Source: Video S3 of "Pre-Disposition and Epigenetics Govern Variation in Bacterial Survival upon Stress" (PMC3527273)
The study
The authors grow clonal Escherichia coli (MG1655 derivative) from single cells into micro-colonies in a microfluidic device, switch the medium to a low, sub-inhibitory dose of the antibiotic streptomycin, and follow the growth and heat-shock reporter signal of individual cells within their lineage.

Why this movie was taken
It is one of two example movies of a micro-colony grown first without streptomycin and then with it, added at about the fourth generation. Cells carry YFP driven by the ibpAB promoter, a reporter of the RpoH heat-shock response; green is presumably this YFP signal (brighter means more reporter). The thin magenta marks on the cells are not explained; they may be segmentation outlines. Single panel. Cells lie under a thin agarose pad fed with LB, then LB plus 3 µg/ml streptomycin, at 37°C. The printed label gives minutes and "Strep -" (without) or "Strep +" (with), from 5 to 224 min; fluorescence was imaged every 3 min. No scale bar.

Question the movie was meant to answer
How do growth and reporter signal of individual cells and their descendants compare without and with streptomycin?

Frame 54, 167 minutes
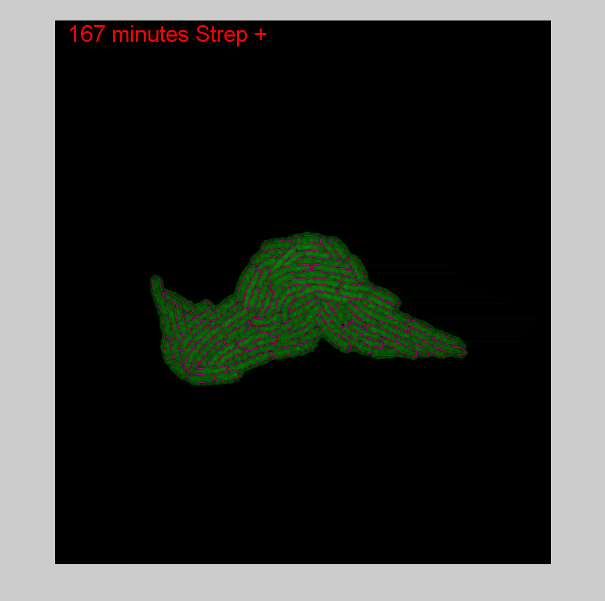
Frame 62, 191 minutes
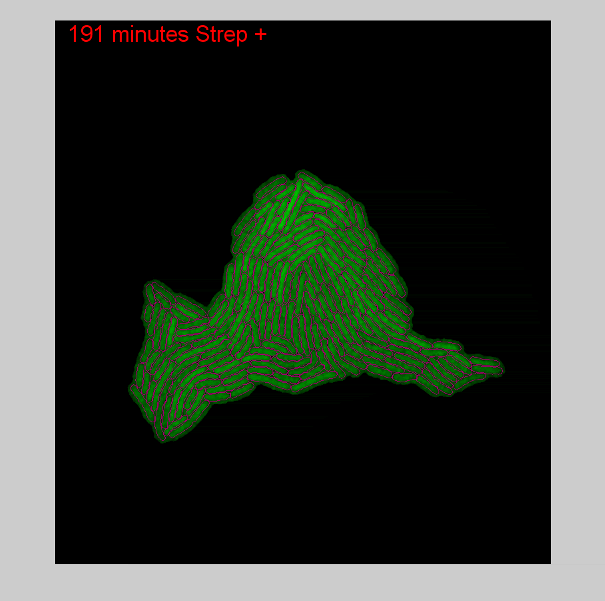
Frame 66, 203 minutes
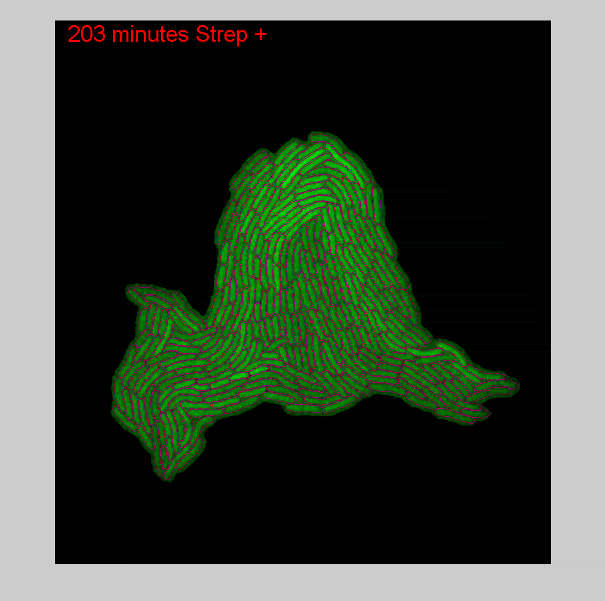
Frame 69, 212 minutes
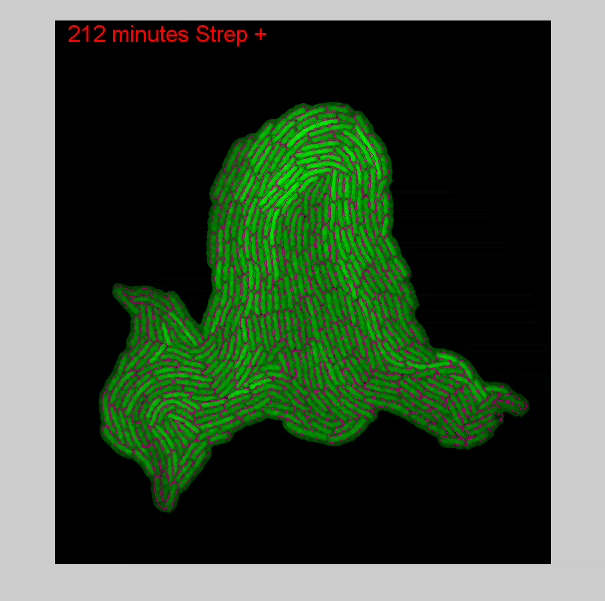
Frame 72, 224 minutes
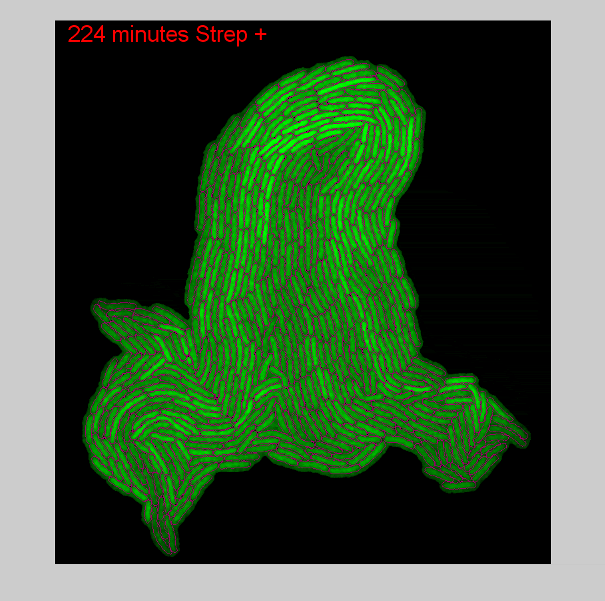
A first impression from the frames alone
Heat-shock output is organised in persistent contiguous patches, consistent with multi-generation inheritance of stress state. Frames show neighbouring cells sharing an ibpAB-YFP level. The bright arch and dim wedge keep an abrupt border over about half an hour, more than one doubling, while growth carries both outward. All cells share genome, medium and drug, and a drug gradient should not be sharp over one cell width or move with the cells. Stable YFP, aggregates and possibly ribosome state or drug uptake can pass to daughters, so the inference is that families carry a stress level fixed near the onset of treatment. Kinship itself is not marked.

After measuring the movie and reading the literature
Stressed bacterial relatives share brightness; already reported there
In one fully traced colony, bacteria under a low antibiotic dose resemble relatives in stress-reporter brightness more than touching non-relatives, as the source paper already reports, but the bright arch is several families lying side by side, on top of a mild brightness gradient across the picture.

The patches are real. At frame 66 (310 cells, 769 touching pairs) neighbours were alike in YFP: 0.59 raw, while shuffled cells never exceeded 0.095. The arch was 1.32 times as bright as the wedge, though arch cells were chosen partly for brightness. Saturation is absent to frame 66.

The first reader could not see kinship, so I linked cells back through the movie. Growth lays families out as stacked layers bent over the dome, so kinship and position are entangled. The deciding test compares touching relatives with touching non-relatives. In this movie 272 kin pairs differ by 0.069 in ln brightness and 497 non-kin pairs by 0.109. Removing a smooth position surface nearly abolishes non-kin likeness (0.087) and leaves most kin likeness (0.574). In Video S2, 3 of 4 such tests excluded zero; the near-onset test at frame 70 did not.

Several measurements go against a simple reading. At drug onset kin were no more alike than non-kin. Before edge correction, onset families barely beat random contiguous blocks, and frame-41 families did not. Likeness does not rise steadily with relatedness. The arch is not a family: its 21 cells come from eight onset families and two of the four earliest clades. Its ancestors were only 4% brighter than those of the wedge at the switch, and the contrast grew to 31% by frame 66. So a level plainly fixed at onset is not shown; a small bias amplified later remains possible.

Position also matters. Cells higher in the image are brighter within families, about 10% per 100 px at frame 66, with the upper daughter lineage brighter in 159 of 227 contrasts. Uneven illumination would explain this, but only 4 of 10 wide families followed it in frame 62, against 20 of 24 in frame 66, so the cause is open. It could supply about a fifth to a quarter of the arch-wedge contrast (inference). The inherited carrier was not tested.

The source paper already makes the main point. It plots the fluorescence lineage tree of this movie (Figure S12), shows sub-lineage variation rising under drug but not without it (Figure 2), reports memory of up to three generations (Figure 4) and names clustered fluorescence (Figure S3). Its position control used growth rate, not fluorescence. Contiguous sub-lineages are also known for the mar promoter, and inherited aggregates after streptomycin. Sound in outline, already published, low interest.

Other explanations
1. A position gradient adds to kinship (about 80% that it is present; about 55% that it is a static imaging gradient such as lamp unevenness). Within families, ln brightness falls by 0.105±0.014 per 100 px down the image at frame 66; of 18 frames tested all estimates are negative, from -0.001±0.035 (frame 54) to -0.184±0.107. The upper daughter lineage was brighter in 159 of 227 separated contrasts at frame 66 and 94 of 150 at frame 62. Against a static gradient: among families spanning many rows, 20 of 24 followed it in frame 66 but only 4 of 10 in frame 62. Against it as the whole story: arch and wedge lie some 60-80 px apart, so it supplies about 6-8% of a 31% contrast, and the kin excess survives position removal. 
2. Drug or nutrient gradient (about 10%): same slope; the average slope shows no clear growth after the drug, though early errors are wide. Not excluded. 
3. Blur from bright neighbours (minor, likely): touching non-kin correlate 0.49, falling to 0.087 after position removal. 
4. Edge dimming (real, partial): 17-22% of variance. 
5. Stress level wholly fixed at onset (about 10%): later ancestors explain more and contrast grows from 1.04 to 1.31. 
6. Geometry of contiguous blocks alone (about 5%): 0 of 150 random partitions matched onset families after edge correction, but about 5% did on raw values.

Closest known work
PMC3527273 (source paper, opened): nearest; same movie, lineage tree and inheritance conclusion. Left over here: which families make up the arch, and a fluorescence (not growth) position effect. PMC10359894 (opened, passages): mar promoter in linear E. coli micro-colonies; contiguous daughter cells share promoter activity over several generations; different operon and inducer. PMC6112618 (opened, passages): streptomycin and heat induce IbpA-marked aggregates inherited asymmetrically as memory; follows aggregates and survival rather than reporter patches. PMC12456302 (search result, not opened): inherited heterogeneity read from microcolonies by RNA sequencing.

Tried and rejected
First combined segmentation and tracking run returned nothing and was rebuilt. Pre-drug kin patches: not found at frame 43 (43 pairs each, low power). Arch as one family: rejected, 8 onset families among 21 cells. Border as a strict family boundary: of 15 facing pairs, 12 differ in onset family, but 3 share it, 4 share a frame-36 ancestor and 8 a frame-24 ancestor; since most touching pairs (497 of 769) are non-kin anyway, 12 of 15 is weak evidence. Raw onset-family R2 is marginal (p=0.047) and frame-41 R2 null (p=0.37 in frame 62, 0.58 in frame 66) until edges are corrected. Neighbour likeness remains between non-kin after family means are removed (0.20, 167 pairs). Tracking errors: 20 of 297 cells at frame 65 had no daughter at frame 66; Video S2 links are poorer early. Not done: dilution-corrected promoter activity, manual check of links, comparison of my tree with Figure S12 node by node.

